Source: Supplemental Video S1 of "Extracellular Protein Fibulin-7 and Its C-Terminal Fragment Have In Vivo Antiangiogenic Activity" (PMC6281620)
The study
The authors test whether fibulin-7 and its C-terminal fragment (Fbln7-C) affect new blood vessel growth, using a rat cornea model and cultured human umbilical vein endothelial cells (HUVECs). In culture they examine attachment, signalling, shape and movement of the cells.

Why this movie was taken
It belongs to the single-cell migration assay. HUVECs on a fibronectin-coated dish, the comparison condition for a second movie on Fbln7-C, are stimulated with VEGF and filmed for 24 hours. The file has 97 frames, so about 15 min per frame if evenly spaced (inferred). It is a single greyscale transmitted-light panel that looks like phase contrast. The methods mention a live nuclear dye (SiR-DNA) for tracking, but no colour channel is visible here. There is no printed clock, scale bar or label; the coating is known only from the caption and file order, and the frames cannot confirm it.

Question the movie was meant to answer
How do individual endothelial cells behave on this coating over a day with VEGF: how far, how fast and how directly do they move, if at all?

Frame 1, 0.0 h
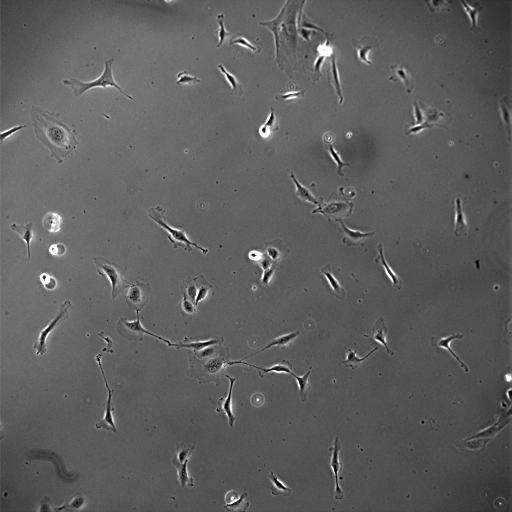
Human umbilical vein endothelial cells normally line a vessel as a flat, closed sheet. Plated this sparsely they have few neighbours to restrain them, and each must crawl on its own. On fibronectin, which the caption but not the frame tells us is here, endothelial cells generally grip through integrins such as α5β1 and αvβ3. Actin polymerisation pushes a lamellipodium forward, new adhesions anchor it, and myosin contraction drags the nucleus and tail along. VEGF, acting mainly through VEGFR2, stimulates this cycle; supplied evenly in the medium, it should raise motility without dictating a direction. The movie asks how far, fast and straight each cell then travels.

At the start, most cells are already attached and polarised. Many are spindle-shaped, several with a thin ruffled fan at one end and a narrow tail at the other, as expected of crawling cells, though one frame cannot prove movement. A few are broadly spread and flat, and so probably slower. Some touch in small clusters or through long, thin processes, which may be retraction fibres or remnants of earlier contact. A handful are round and phase-bright, meaning weakly attached, dividing or dying; later frames should separate these.

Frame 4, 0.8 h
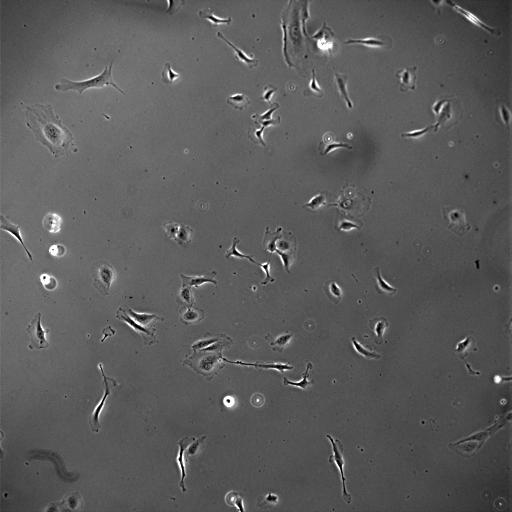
Two processes now run together: the cells crawl, and several are dividing. The elongated cell left of the central cluster shortened, rounded up phase-bright and then reappeared as a flat pair with two dark bodies, all within about 45 minutes. That is mitotic rounding, division and respreading: a cell dismantles most adhesions, stiffens its cortex, then re-grips. Two cells that were round at the start, one above the centre and one in the central cluster, also each seem to have given rise to two, so these were probably dividing rather than weakly attached. The central pair still shares a thin strand, perhaps a midbody bridge. Another spindle below the lower cluster has just rounded up, probably entering mitosis. The three round bodies near the left edge have not changed and are more likely dead or unattached.

Between divisions, the slender cells reshape and shift by up to about a body length, in varied directions, as expected of VEGF without a gradient. One cell drew in the long process linking it to the lower cluster. The big flat cells barely move, probably because their adhesions hold them broadly.

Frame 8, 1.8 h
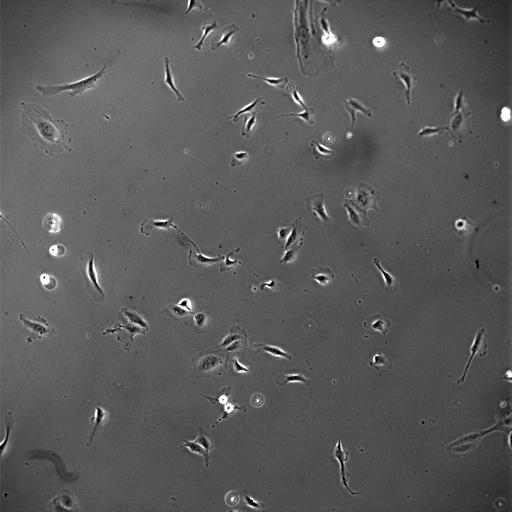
The system is now converting divisions into separate migrating cells, as newly divided sisters pull apart. The pair left of the central cluster split and crawled in opposite directions, spinning out a long tether that still joins them. The round cell below the lower cluster did divide: it became two-lobed, then two branched daughters within about half an hour. Their bodies have since drawn up bright while their processes stay anchored, probably from high myosin contractility before adhesions mature. The strand-linked central pair also contracted, one to a bright ball, then flattened partly again. Rounding alone is therefore not proof of mitosis. A spindle near the top, a cell at the right edge and one of three cells just above the lower cluster have newly rounded and may be entering division.

The lower cluster's second long process, on the side opposite the one lost earlier, now shortens as well, between 0.8 and 1.2 h, and its cell body is pulled back toward the cluster. Single cells wander and turn, the upper cluster disperses, and the big flat cell at far left stays put.

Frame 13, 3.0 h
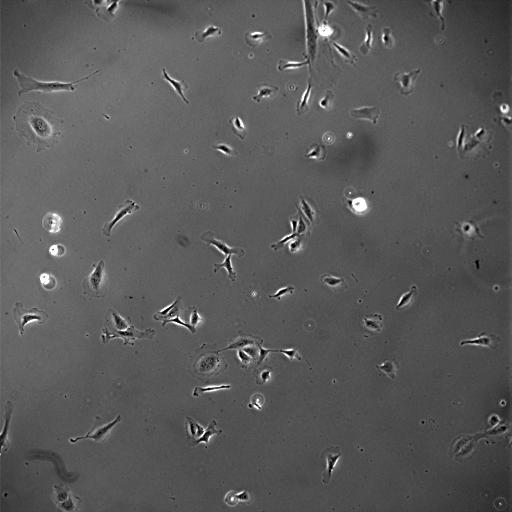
The population is still dividing as it migrates, and mitosis briefly interrupts crawling rather than ending it. The spindle beside the lower cluster rounded by 2.2 h, became two-lobed by 2.5 h and respread as two daughters by 2.8 h. They now pull apart on a stretched strand, probably a midbody bridge or retraction fibre, one against the cluster. A central-cluster cell followed the same course. The rounded cell just above the lower cluster cleaved by 2.2 h, and by 2.5 h its slender daughters lay on either side of their flat neighbour. The round cell near the top stayed bright longer, then yielded two slender daughters, confirming the suspected division; the one at the right edge also appears to have become two by 3.0 h.

The bright, contracted daughters below the lower cluster were lengthening again by 2.0 h, so their tension was rapidly reversible. The tethered sisters have disconnected: one crawled away and drew in its tail, the other stayed with its neighbour.

Flat shapes can also collapse. The large cell near the top narrowed from a broad sheet to a strip, and a flat cell right of centre became an irregular bright mass, then a ball; mitotic entry, contraction or death are all possible.

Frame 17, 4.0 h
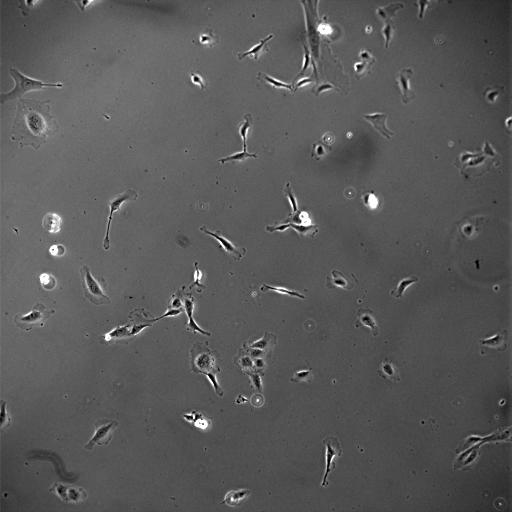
Cells are now meeting as well as separating, and contact changes their behaviour without always holding them. The lower cluster compacts: one member draws in its long process within about 15 minutes, and a neighbour from below joins by 3.5 h. Two lone cells above the central cluster also meet, and the two lower-left groups link into a chain. Endothelial cells generally join through VE-cadherin, which is probable here but unseen. A spindle docks against the large flat cell by 3.2 h, then elongates outward while still touching it.

The sister strand thins and is gone by 3.5 h; the freed daughter lengthens, then shortens, so it has not kept a stable front. By contrast, the big cell at upper left retracts its long tail as its opposite edge spreads, a coordinated front-rear cycle.

Division continues in two places at once: a central-cluster cell and another in the small group below the lower cluster are both round by 3.8 h and two-lobed by 4.0 h, while their neighbours stay attached beside them. The ball right of centre has stayed bright for an hour without dividing, making routine mitosis less likely.

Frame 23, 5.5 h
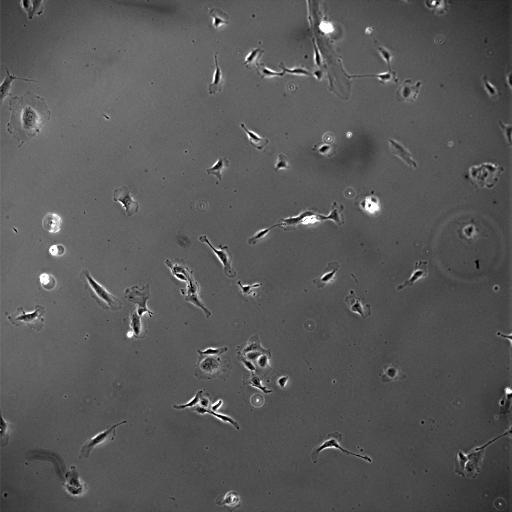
The endothelial cells are swapping partners, so these contacts are holding them only briefly. The spindle docked on the large flat cell below the centre stretches away, keeps a thin tether at 5.0 h, and reaches the group below it by 5.2 h. Meanwhile a cell leaves the upper group of the lower-left chain, trails a strand back to it, docks on the opposite side of the same flat cell by 5.0 h, then spreads along its edge. That chain breaks by 4.8 h, the two cells that met above the centre part, and another leaves the central cluster upward. Traction probably exceeds the strength of young junctions, though neither is measured here.

Both divisions finish: the central one by 4.2 h, after which that cluster stretches into a chain, and the lower one by 4.5 h, as two mirror-image daughters that stay with their group. Polarity is equally short-lived: the long-tailed cell at left absorbs its tail, ending as a broad fan with little net travel, while the spindle below the centre shortens, turns and branches.

The ball right of centre is now irregular and mottled, without visible daughters; blebbing death is more likely, but late respreading remains possible.

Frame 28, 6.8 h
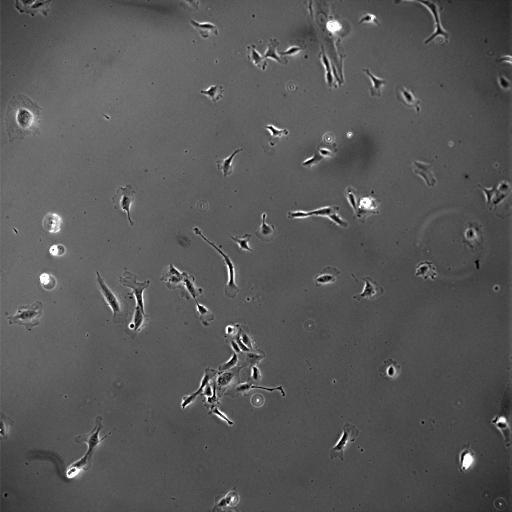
The endothelial cells below the centre are now gathering faster than they part. The spindle on the large flat cell bridges to the neighbouring cluster by 5.8 h, and the group below joins through the same flat cell. By 6.8 h all three form one branching network. A lone cell crawls down, rounds at 6.2 h and reaches its upper edge without dividing. The flat cell is no fixed anchor: its body shifts by most of a typical cell length toward the cluster between 5.2 and 6.5 h, then settles, probably because the bridging cell tows it. This gathering qualifies my emphasis on brief contacts. Elsewhere exchange continues: the central chain sheds two cells from its left end, and another moves beside the bright ball, which still shows no daughters.

Motility varies between cells. The long spindle left of centre extends its lower front while its upper tail stays gripped, so it stretches more than it travels, probably because rear adhesions release slowly. A lower-right cell retracts its long tail and re-forms along a new axis.

Near the lower-right edge, one of three touching spread cells turns round and bright by 6.0 h, and by 6.8 h its neighbours are drawn up with it into one bright mass; mitosis or contraction remains open.

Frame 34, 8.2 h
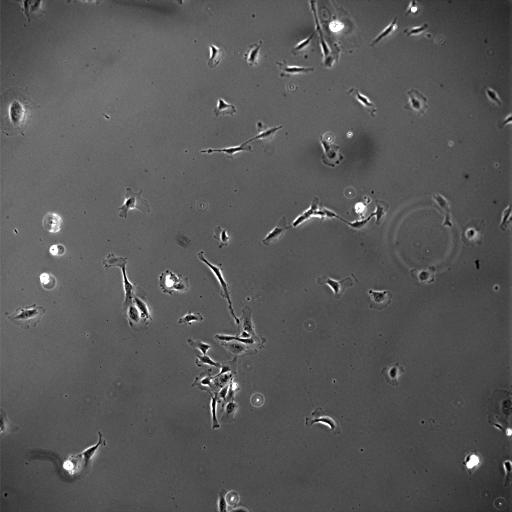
The endothelial network is being pulled and remodelled rather than stabilised. Below the centre, its waist thins after 7.2 h, and by 8.2 h an upper group and a lower cluster are almost separate, so the gathering I described was no lasting trend. The cell with the long branched process reels it in between 7.2 and 7.5 h, probably as its outer adhesions release and myosin contracts.

The long spindle left of centre does advance its lower tip, touching the upper group at 7.5 h. Its other end meets a neighbour by then, briefly extending a loose line toward the central chain, but loses it by 7.8 h. Two lone cells above join end to end.

One central-chain cell rounds at 7.2 h and has respread by 8.0 h, consistent with division, though crowded neighbours obscure the daughters. Left of centre, two clustered cells draw into a bright mass by 7.5 h, fate unresolved. The lower-right ball remains bright after two hours without daughters, making routine mitosis less likely.

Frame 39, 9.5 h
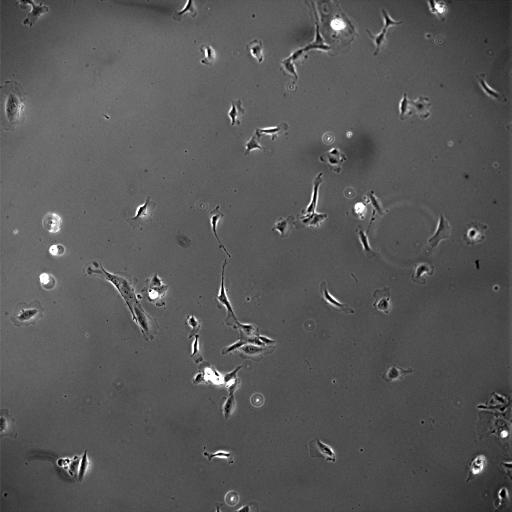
The lower network has now come apart, after one cell collapsed abruptly. The flat cell at the hub of its lower half, stationary since about 6.5 h, is spread at 8.5 h but a bright, irregular mass by 8.8 h, still tied to neighbours. Rapid actomyosin contraction with loss of adhesion would fit; it stays bright, so death is possible. The last link to the upper group is gone by 9.0 h. Below, a trailing cell detaches by 9.2 h, recoils into a compact body, then re-extends along a new axis.

Contacts remain reversible: the central chain fragments by 8.5 h, while the end-to-end pair above parts, then meets again by 9.5 h. The left-hand trio instead stays together, as one member moves up along its neighbour and spreads, perhaps a firmer junction.

The lower-right mass elongates slightly and gains dark, vacuole-like spots by 9.2 h without clear daughters, which looks more like a stressed or dying cell than mitosis. At lower left, a bright body becomes vesicular by 8.8 h, suggesting blebbing death.

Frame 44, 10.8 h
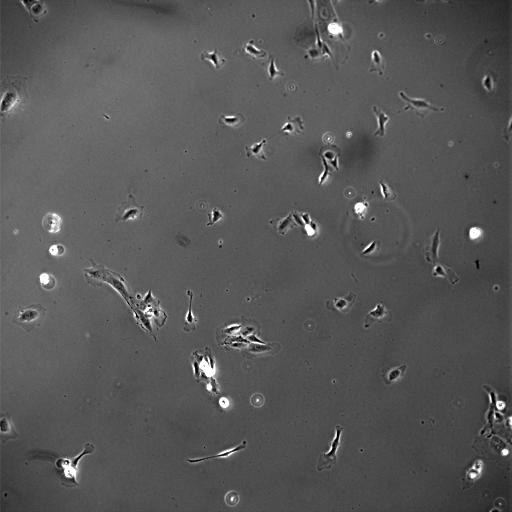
The endothelial cells are turning stored tension into rapid shortening, which compacts some groups and breaks others. The spindle above the lower network loses its upper partner by 9.8 h, reels in its long process and is absorbed into the group beneath by 10.8 h. The long central cell does the reverse: after bridging to a neighbour above, it lets go below between 10.5 and 10.8 h and recoils upward. Whichever end has the weaker adhesion or junction probably gives way under myosin tension.

The collapsed mass remains bright as neighbours crowd it; one below rounds by 10.8 h. The unresolved bright pair left of centre partly respreads against the trio, so its contraction was at least partly reversible.

A spindle at lower left rounds by 10.0 h and respreads without clear daughters. A flat cell at right and a central-group cell also round, perhaps for mitosis. Meanwhile a lone cell near the bottom stretches severalfold with little net travel.

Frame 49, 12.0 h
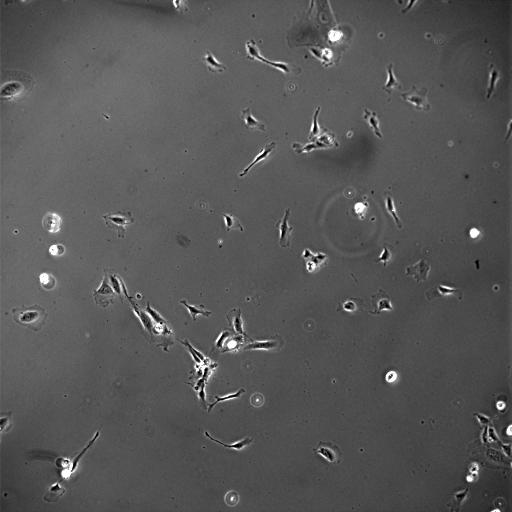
The endothelial cells are respreading after contraction and division, and their groups regroup again. The rounded cell beneath the collapsed mass was in mitosis: two branched daughters replace it by 11.2 h. One apparently moves into the group above; the other becomes a spindle touching its lower end. The mass itself loses much of its brightness from 11.2 h as slender cells extend from it, one nearly reaching the left-hand group. That makes death of the whole group unlikely, though not of every member.

The central chain shows tension breaking a contact: its left cell stretches a link until 11.8 h, then separates as a spindle while the other three compact away from it. Their rounded member stays bright for over an hour without clear daughters.

Above, two lone cells join end to end by 11.2 h and stay linked, and another crawls down into a small group. The severalfold-stretched cell near the bottom shortens by 11.0 h, then re-extends. A spread cell at right narrows, then rounds by 11.8 h, perhaps entering mitosis.

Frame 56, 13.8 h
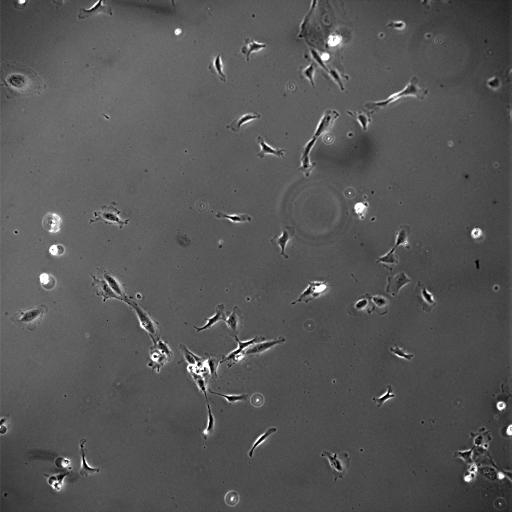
The endothelial cells briefly assemble their largest network yet, then lose the connections between its groups. The left-hand group hooks onto the lower network by 12.5 h, and a cell bridges from the central group by 13.0 h. The left link is a thin, arched strand at 13.2 h and gone by 13.5 h; the central bridge has nearly parted by 13.8 h. Thin links probably carry few adhesions and fail as cell bodies contract. The network's core has turned bright again, so its earlier respreading was partial.

The rounded cell at lower right was in mitosis: it elongates at 13.0 h, then becomes two spindles that separate. The central rounded cell dims by 13.0 h, still without clear daughters.

Elsewhere, the upper end-to-end pair splits by 13.0 h and its right-hand member joins the cells beside the large flat cell. At lower left, the long spindle draws in its process by 12.2 h, detaches and re-forms a branched shape nearby, so shortening here precedes repolarisation.

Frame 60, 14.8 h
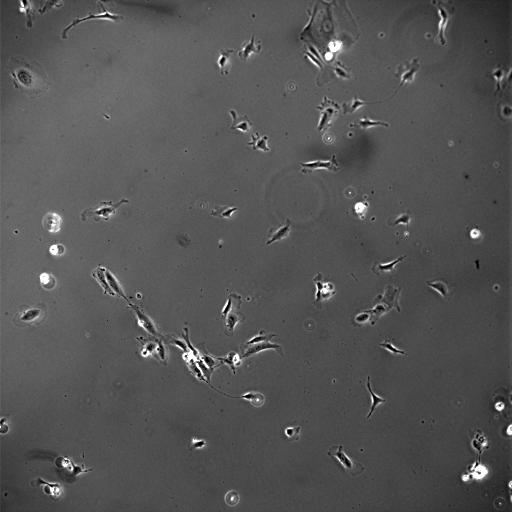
The endothelial cells are rebuilding some links to the lower network while others fail, so the losses I described were partly temporary. The left-hand group and the network's core touch again by 14.8 h. The central bridge cell re-extends to the core while losing its two right-hand neighbours. The cells above let go between 14.5 and 14.8 h, drawing into a compact pair.

Two trailing cells show different ways of bearing tension. The lower one detaches between 14.0 and 14.2 h and shortens into a compact body; the other pays out a long, thin tether as its body shortens, still attached. The tether probably holds because its end adhesions or junction resist contraction.

Higher up, the vertical pair splits by 14.5 h and its lower member turns sideways, while two cells at upper right separate but keep a fine strand. The spread group at lower right contracts into a brighter mass, cause unresolved. The bright body below centre becomes lobed and mottled without clear daughters, so blebbing is possible.

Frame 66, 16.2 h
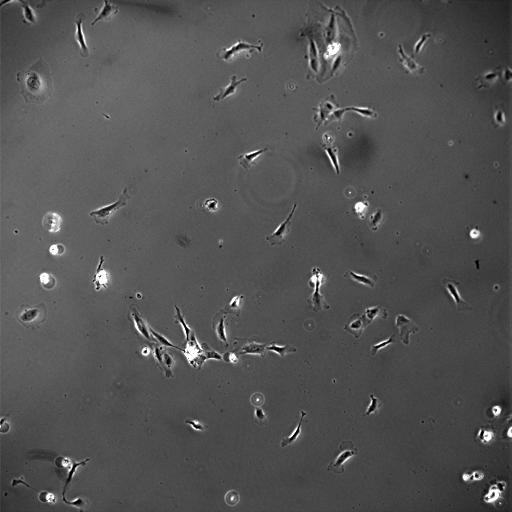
The endothelial cells are losing their weaker ties to the lower network while those still attached close around its core. The long tether lets go at the core by 15.0 h and is reeled in by 15.8 h, so the trailing cell's own end held and the distal contact failed. At the far left, the link to the paired cells is only a faint strand at 15.5 h; by 15.8 h it is gone and the pair has collapsed into a bright mass. Loss of a neighbour's pull may have let it contract, or its contraction may have broken the link; death is possible. The core stays bright and compact.

On its right, two side-by-side cells slide into an end-to-end chain. The compact pair above parts by 15.8 h; one member takes a crescent shape at 16.0 h, suggesting a brief broad front, then elongates.

The bright body below centre has a cell stretching from it by 15.2 h, so at least one member is viable. Higher up, two cells that had come close at 14.8 h crawl steadily apart, and a lone spindle left of centre has rounded, perhaps for mitosis.

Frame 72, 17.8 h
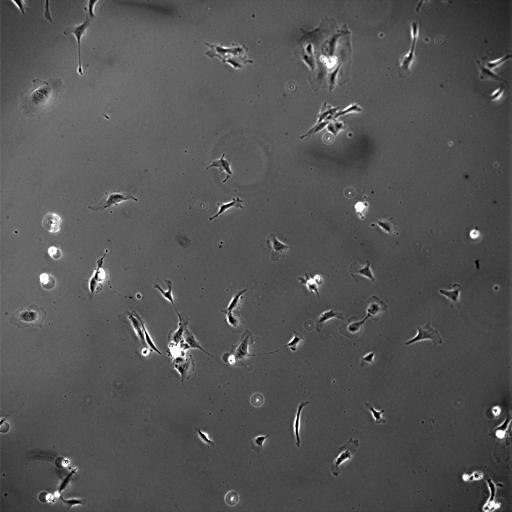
The endothelial cells keep trading the lower network for smaller groupings. One left-hand cell slides beneath the bright core and spreads against it by 17.5 h, leaving two slender partners that no longer visibly reach the core. The core's upper cell crawls outward on a thinning stalk, branches by 17.5 h and looks detached by 17.8 h. On the right, the outer chain cell pulls its link into a fine strand by 17.0 h, and by 17.8 h the connection is barely traceable. Persistent protrusion at the free end probably supplies this pull.

Contact is re-formed as readily: the crescent cell and its former partner rejoin by 17.0 h, and lone cells reach two upper groups. Two cells at right link by 16.8 h, then part by 17.2 h.

The rounded spindle respreads by 17.2 h as one visible cell, so the mitosis I suggested is unsupported. The collapsed far-left pair partly re-elongates, making death of both unlikely. Below centre, a cell crawls free of the bright body by 17.5 h, confirming that member's viability.

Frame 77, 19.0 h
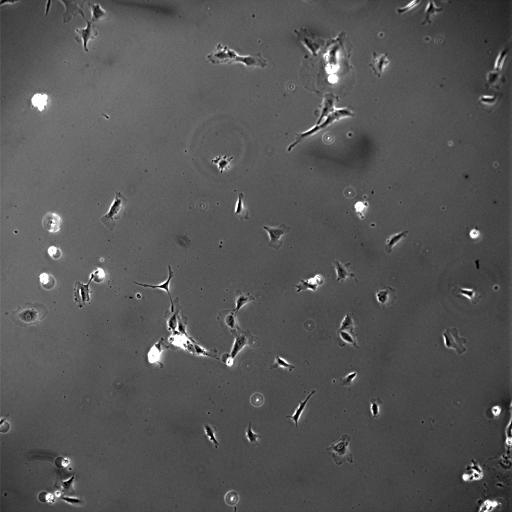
Even long-spread endothelial cells can lose their grip abruptly. The flat cell at upper left, still broad at 18.2 h, is a bright lobed mass by 18.5 h and stays so. A dividing cell usually makes a smooth ball, so blebbing death or extreme contraction seems likelier. The two slender partners left of the core spread and ruffle, then collapse together between 18.8 and 19.0 h, fate open. The far-left pair resolves into one spread cell and one bright ball, so at least one is viable.

Surviving cells keep exchanging contacts. The three-pronged cell is joined to the core by 18.5 h, so the detachment I described was at most brief. On the core's right, three cells chain together by 18.5 h, and the core stretches a process to them by 19.0 h. The outer cell loses its strand by 18.2 h, elongates, then shortens with little net travel.

Right of centre, the pair's strand is barely traceable at 18.2 h and gone by 18.5 h, by when one member lies beside another neighbour. Beside the upper flat cell, another rounds by 18.8 h, perhaps for mitosis.

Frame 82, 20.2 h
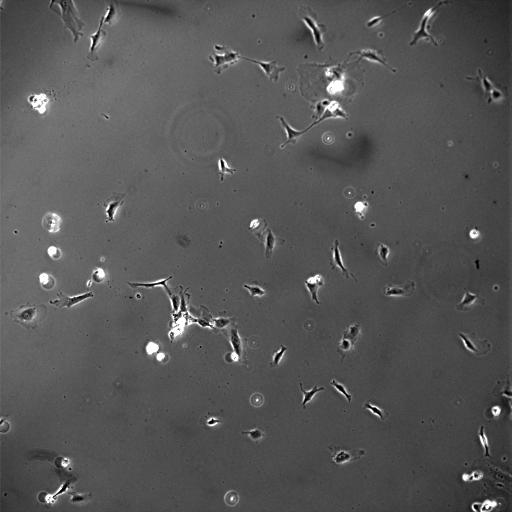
The endothelial cells rebuild a failed link by protruding again. On the core's right, the outstretched cell loses its distant contact and shortens by 19.5 h, then extends to the nearer chain cell by 20.0 h; by 20.2 h the core and both remaining chain cells are joined. The chain's uppermost cell had already left by 19.2 h. The contact probably failed under tension while the cell's actin machinery stayed active.

Left of the core, the collapsed partners separate from it by 19.5 h as two bright balls and do not respread, so lasting detachment or death looks likelier. The upper-left collapsed cell becomes more vesicular, strengthening the case for blebbing death.

Elsewhere, contraction resets polarity: a spindle below the centre compacts at 19.2 h, then re-elongates along a new axis by 20.0 h without dividing. Near the top, a joined pair pulls apart onto a thin strand. The bright cell on the upper flat cell still shows no daughters.

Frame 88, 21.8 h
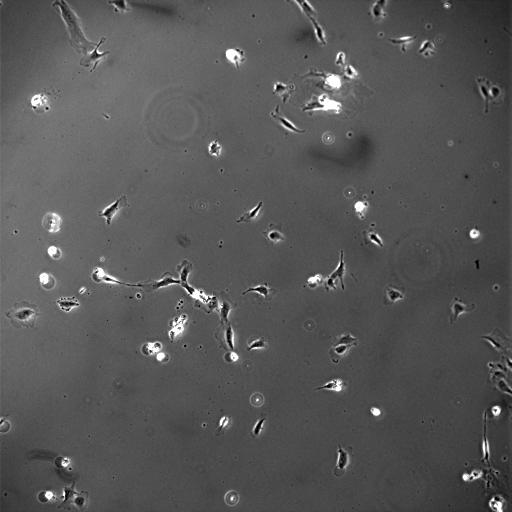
The endothelial cells of the lower network pull free of its bright core while keeping hold of one another. Their last visible connection to it goes between 21.2 and 21.5 h, leaving a vesicular mass that does not respread. That mass is probably dying or dead cells, so what I called the core was partly a passive hub. The survivors form a chain whose left end crawls onto the long-rounded far-left body by 21.8 h; the chain's middle turns bright, consistent with a new contraction.

Above the chain, the central pair's bright member respreads by 20.8 h, and the two crawl apart, breaking their strand by 21.5 h. Near the top, another pair, still spread at 21.5 h, is one bright mass at 21.8 h, another abrupt collapse. Right of centre, a cell reaches from the other bright body to a spindle by 21.2 h.

Below, two spindles join by 20.5 h, then one rounds by 21.0 h without losing contact. Their neighbour is a ball from 20.8 h, perhaps mitotic, but neither shows daughters. A lower cell stretches by 21.0 h and is compact again by 21.2 h.

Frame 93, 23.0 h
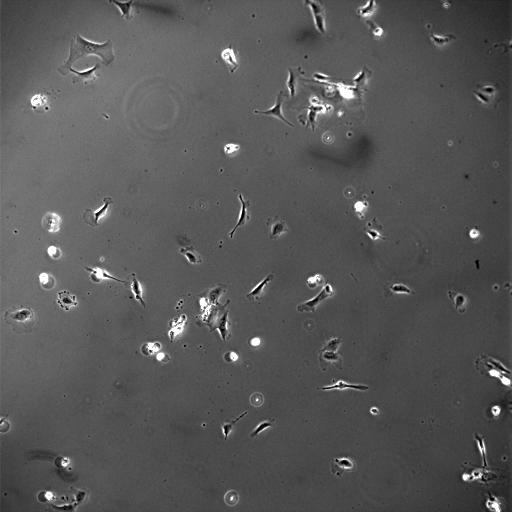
The surviving endothelial chain breaks into separate groups as its contraction exceeds its weak links. Its upper cell thins its contact to a strand by 22.2 h and is free by 22.5 h, when the left partner also lets go. The bright middle compacts, then partly respreads with a cell beside it by 23.0 h, so its contraction was at least partly reversible. At the left end, the far-left body stays round and in place, while the cell that crawled onto it lies across it, reaching past it on one side and toward its old partner on the other. The round body thus probably serves only as a foothold.

Opposed protrusions can lengthen a cell without moving it: the spindle left of centre shortens, then stretches from both ends between 22.2 and 22.8 h with little net travel. At upper left, the long flat cell broadens into an arched sheet touching its neighbour around an open gap, probably tensioned between adhesions at its corners.

Beside the former chain, a spread cell is a ball by 22.2 h and remains so, without daughters; mitosis is still possible. The lower ball that formed at 20.8 h instead shrinks to about half its bright area by 22.5 h without dividing, so death is likelier there. From the lower bright body on the upper flat cell, a viable cell now stretches out.

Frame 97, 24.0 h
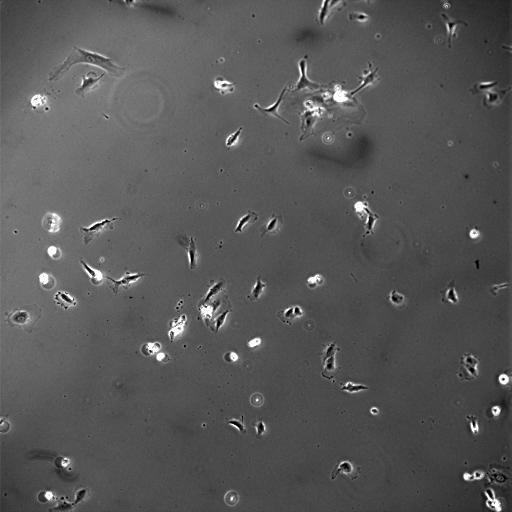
The surviving endothelial cells end the day still motile, contracting and re-extending without settling into a stable network. Above the centre, an isolated cell that has been contracted and bright since about 22 h forms a smooth ball again at 23.5 h, then respreads as one spindle by 24.0 h. So even smooth, prolonged rounding need not mean mitosis.

At upper left, the arched sheet narrows into a strip and its neighbour comes free by 24.0 h, opening the gap between them. Unequal adhesion turns shortening into movement: a lower spindle draws in its left end while its right end stays put, so its body shifts that way. At lower right, another releases its bottom contact by 23.8 h and recoils upward.

Viable cells also separate from bright debris: one leaves the right-edge mass by 24.0 h, and others stretch from the upper flat cell's margins. Motility was sustained over the day, but with frequent turns and brief contacts; speed and directness need tracking.

